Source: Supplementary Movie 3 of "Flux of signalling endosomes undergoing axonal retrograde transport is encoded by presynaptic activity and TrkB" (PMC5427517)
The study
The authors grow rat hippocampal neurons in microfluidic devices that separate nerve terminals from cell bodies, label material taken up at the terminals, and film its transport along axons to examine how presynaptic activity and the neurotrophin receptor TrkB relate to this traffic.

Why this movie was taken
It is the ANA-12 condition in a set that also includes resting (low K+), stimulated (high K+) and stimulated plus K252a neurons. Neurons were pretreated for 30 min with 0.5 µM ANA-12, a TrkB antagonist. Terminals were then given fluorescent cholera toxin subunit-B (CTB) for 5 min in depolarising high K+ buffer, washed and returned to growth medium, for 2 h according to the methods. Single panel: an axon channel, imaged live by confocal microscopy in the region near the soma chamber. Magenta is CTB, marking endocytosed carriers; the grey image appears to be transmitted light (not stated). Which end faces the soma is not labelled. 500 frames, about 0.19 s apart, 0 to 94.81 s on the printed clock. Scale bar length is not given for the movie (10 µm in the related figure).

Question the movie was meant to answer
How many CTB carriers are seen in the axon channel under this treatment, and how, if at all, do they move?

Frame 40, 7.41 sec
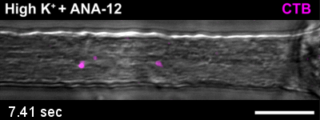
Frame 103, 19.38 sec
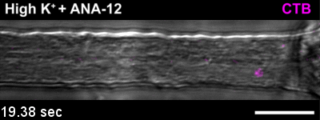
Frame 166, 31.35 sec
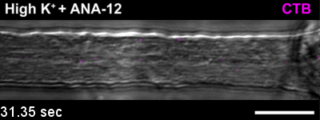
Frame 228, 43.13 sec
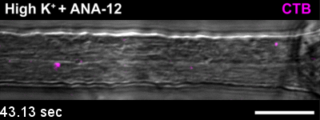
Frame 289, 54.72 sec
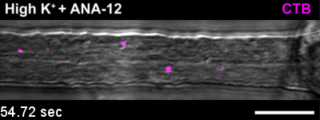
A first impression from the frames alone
Several bright carriers repeat the same detour, blurring and sometimes stalling at the same bend, as if one axon carries them. Frames: the second bright carrier (about 8-13 s), the large carrier (46-55 s) and the halting third carrier (67-84 s) trace closely similar paths. Each swings about 1 µm toward the lower channel side near the bright cross-band, becomes a faint patch or ring there, and returns to about the same height further on. Two of the three nearly stop in this stretch. While the second carrier is blurred, the leader ahead stays compact, so global focus drift alone does not explain it. Inference: they may share one axon that bends in depth and sideways. This would give a fixed anatomical cause for some defocus, a second hindrance site besides the mouth, and a case for a few axons supplying much of the bright traffic.

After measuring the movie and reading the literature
Some cargo spots share one bent path
Three of six tracked bright cargo spots swing about one and a half micrometres sideways at the same place in the channel; two follow nearly one path and pause near the bend, but the third stays out of focus far longer and does not pause, so one shared axon and a fixed obstacle are both unproven.

Carriers inside one axon should repeat one another's path. The reader saw three bright carriers make one detour, blur and sometimes stall, and suggested a single bent axon.

Two limits come first. The channel has no axon label and no z-stack, so axon identity and depth are inferred. And the clustering of stalls at the bend did not pass a shift test (p 0.15).

The detour is real for 3 of 6 carriers tracked in the lower half. B, C and F each swing 8-10 px (1.3-1.7 µm) toward the lower wall between x 75 and 130, after wall movement of at most 0.4 px is removed. A, C2 and D leave the same upstream lane but pass straight. C2 overtakes the stalled C in its own lane, sharp while C is a ring.

C and F are the closest of 15 pairs, 0.15 µm rms apart over x 95-247, which makes one axon the likelier reading (about 60%). Yet they part by up to 0.33 µm at x 159, well beyond the measuring error, so neighbouring fibres remain possible. B parts from C by more than 2.5 px in 4 of 19 bins but lies within its own scatter of F. What sets B apart is focus: it remains a ring at x 160-255 (radius 3.17 px), where C is 2.15 and F 1.67, with nearly the same transmitted sharpness. It was probably in another fibre at another depth, only a little more likely than not.

Blur and stall come apart. B blurs most and never stalls. F stalls for about 10 s in total but is no wider than the straight carriers (2.15 against 2.1-2.2 px). Only C does both. Five of six C and F stalls fall in x 110-142, at five different positions, and stalls in other lanes occur along much of the channel. A second hindrance site is not shown; nor is supply of most bright traffic by a few axons.

All three other movies show reuse of curved lanes, but spot width is tied to place in only one, where stationary patches confound it.

The paper plots bundled curved tracks (Figures 2d, 6a, 9b, Supplementary Figure 1d), single-axon kymographs with dwelling (Figure 2f) and curving fibres in the channel (Figures 4a, 7a), without discussing blur or a shared bend in what was read. Repeated pausing at fixed axonal positions, with other cargo passing, is known from C. elegans (PMC7873188). What remains is a small example of ordinary axon geometry, and a caution that spot size in single-plane movies varies with depth.

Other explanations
1. One axon carries B, C and F (reader's reading), about 30%. For: same swing, second dip, B-F 1.3-1.4 px rms. Against: B-C differs by more than 2.5 px in 4 of 19 bins; B's much longer defocus. Would need bundle movement in depth.
2. Three different neighbouring fibres of one fascicle, about 30%. For: C-F differ by up to 2 px locally; widths differ. Against: C-F is still the closest pair. Beta-tubulin images (Figures 4a, 7a) show several fibres running side by side.
3. A fixed hindrance at the bend, about 15%. For: 5 of 6 C and F stalls within 32 px. Against: p 0.15; five different positions (110, 127, 130, 139, 142); only two carriers; B passes freely; stalls elsewhere; a faint carrier (frames 221-243, x 103 to about 168, unresolved in the middle) seems to pass at about 2.9 px/frame.
4. Global focus drift, under 5%: sharpness near constant; A and C2 compact while B and C are blurred.
5. Optical distortion by the bright cross-band, under 10%: A, C2, D and F cross it with radius 2.1-2.2 px. For: width correlates with band brightness in this movie (r 0.49), but not in the others (-0.31, -0.04, -0.21). Figures 2a and 4d show similar bright bands as part of the device.
6. Swelling of the carrier itself, about 5%: rings that sharpen again fit defocus better.
Rivals 1-2 and the best reading overlap with 3-6 and do not sum to one.

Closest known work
Nearest, opened (passages): PMC7873188. In C. elegans axons, synaptic vesicle precursors repeatedly pause at the same positions, assigned to microtubule ends, while others traverse. Same: some pause and some pass at a place. Differs: sites required at least 10 traversing and at least 5 pausing vesicles; other cargo and organism; no bend or depth. Left as new here: only a two-carrier example in cultured hippocampal neurons, not statistically established.
PMC6823667 (opened, passages; review): stationary cargo, actin-rich regions and narrow calibre stall axonal cargo locally; no shared bend.
PMC9008462 (opened, passages): BDNF quantum dots in microfluidic sensory axons run and pause, some along the same axon less than 1 µm apart; cites NGF endosome pauses attributed to local axon structures.
PMC10645962 (abstract only): overlaid cargo tracks reveal cytoskeletal highways and traffic jams; not axon bundles.
PMC5427517 (source): overlapping curved tracks and dwelling plotted.

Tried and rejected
Global focus drift. Stage drift. Cross-band as general cause of blur. Reproducible position-fixed blur over the whole movie (r 0.20, p 0.14). Clustering of C and F stalls (p 0.15; few events, so low power). B as clearly separate by path: not upheld after larger centroid windows, since B-F is 1.3-1.4 px rms. First tracking pass was discarded for C2 and early F; in a check C2 at x 105-118 is contaminated by C and F at x 72-83 by stationary spots, so those points carry no weight, and a check excludes frames where tracked carriers are near each other. Automated linking merges tracks across stationary spots and was used only for stall positions. Speed against path curvature was not run.

